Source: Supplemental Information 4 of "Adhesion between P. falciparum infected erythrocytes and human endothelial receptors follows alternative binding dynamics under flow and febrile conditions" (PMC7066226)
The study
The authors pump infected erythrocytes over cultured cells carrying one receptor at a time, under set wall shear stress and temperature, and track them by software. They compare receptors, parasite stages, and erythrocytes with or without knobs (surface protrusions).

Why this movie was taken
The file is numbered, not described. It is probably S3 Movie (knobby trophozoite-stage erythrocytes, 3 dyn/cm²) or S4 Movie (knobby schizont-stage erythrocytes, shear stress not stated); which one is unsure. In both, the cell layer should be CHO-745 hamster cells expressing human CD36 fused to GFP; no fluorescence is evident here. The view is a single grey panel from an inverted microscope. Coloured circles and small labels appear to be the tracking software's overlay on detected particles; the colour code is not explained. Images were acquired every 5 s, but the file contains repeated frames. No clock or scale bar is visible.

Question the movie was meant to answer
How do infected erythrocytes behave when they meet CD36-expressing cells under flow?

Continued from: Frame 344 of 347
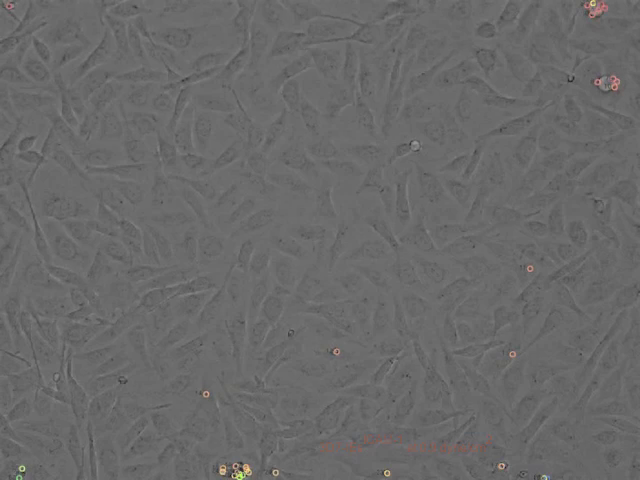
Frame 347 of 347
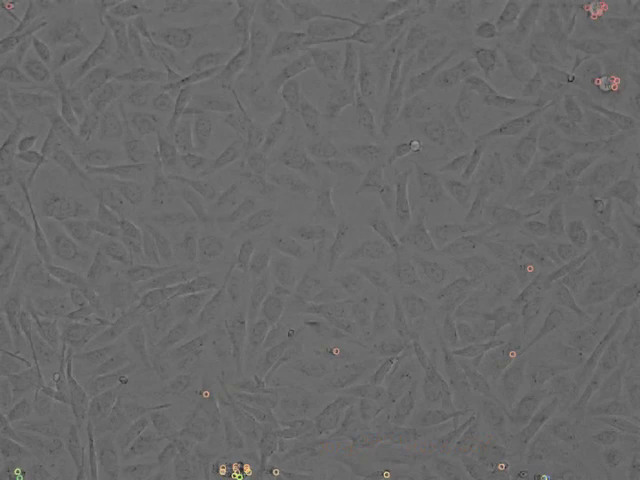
The movie ends with the attached bodies holding still while other erythrocytes pass. The erythrocyte-sized bodies on the carpet, marked or not, including the latest arrival, keep their places through the only real step (the other images repeat), so the net gain in my last note does not continue. Their PfEMP1–receptor bonds probably still balance the drag. The mark near the elongated CHO process also stays where it jumped to, as a granule would. A dark streak along the flow axis appears on the carpet only in the last image, most likely an erythrocyte passing unbound. The marks shifting by the lower edge stay within tracker error.

Over the whole movie, capture looks rare and mostly stationary, with no convincing release; slow rolling is supported for one particle. The fading caption names ICAM-1 in the place where the authors describe the erythrocytes, so it most likely means parasites selected for ICAM-1 binding, and an ICAM-1 carpet remains likely but unstated.

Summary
Unbound erythrocytes sweep over a stable carpet of CHO cells as short parallel streaks, and only a few are caught. From other work, PfEMP1 on knobs binds endothelial receptors, and a cell stays while new bonds balance the drag. Each image is repeated for about three frames, so at 5 s per image the movie would cover nearly ten minutes; I give times as frame numbers.

The useful bodies are those as wide as an erythrocyte. One crept along the flow axis near the lower edge, in bursts and pauses, until about 233, then held. Six others came into view on the carpet: one near the large bright rounded cell (marked more heavily from about 8, clear by 59), one beside a thin CHO process (clear by about 140), two near the lower edge (by 191), one on a smooth patch (185) and one at 341. All were still there at the end, and none was seen to leave. Most other tracked points were granules about a third as wide, often visible before and after their marks. Streaks were plentiful in the first 50 frames, hardly seen from about 50 to 180, when file compression could have erased faint ones, and present again later.

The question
For CD36, this movie does not give an answer. Its caption reads 3D7-IEs with superscript ICAM-1 at 0.9 dyne/cm², and the trophozoite 3 dyne/cm² and schizont captions belong to other files. The superscript probably means parasites selected for ICAM-1 binding, as in related work (PMC7074740); the receptor on the carpet is not stated, though ICAM-1 is likely. For behaviour under flow, it answers partly: most erythrocytes pass, a few arrest and stay for minutes, and one rolls slowly before arresting. Without a receptor-free carpet or identified infected cells, specific binding is not shown here.

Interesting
1. The lower-edge particle advanced about seven ring widths, roughly six erythrocyte widths, by frame 233. It did so mainly in bursts (44–47, 80–89, 227–233) and then held to the end. This supports rolling with pauses and final arrest, perhaps as bonds accumulate. Moderate confidence, since several marks crowd it later. Test with faster imaging, stained parasites and a receptor-blocking antibody.

2. Attached erythrocyte-sized bodies accumulated without a visible release. Once enough bonds form, hold may last minutes at this weak drag, so capture, not bond lifetime, would limit the number bound. Moderate confidence, because few cells were caught. Test by raising shear stepwise after capture and comparing with receptor-free cells.

3. The marks misstate adhesion here: granules are counted, one body can carry three marks, and the clear capture at 341 has none. Track numbers run roughly down the field in the last image, as in other movies of the set, so tracking probably ran backward from the end. High confidence for the granules, moderate for the direction. Test by recounting with a size threshold and a DNA stain.

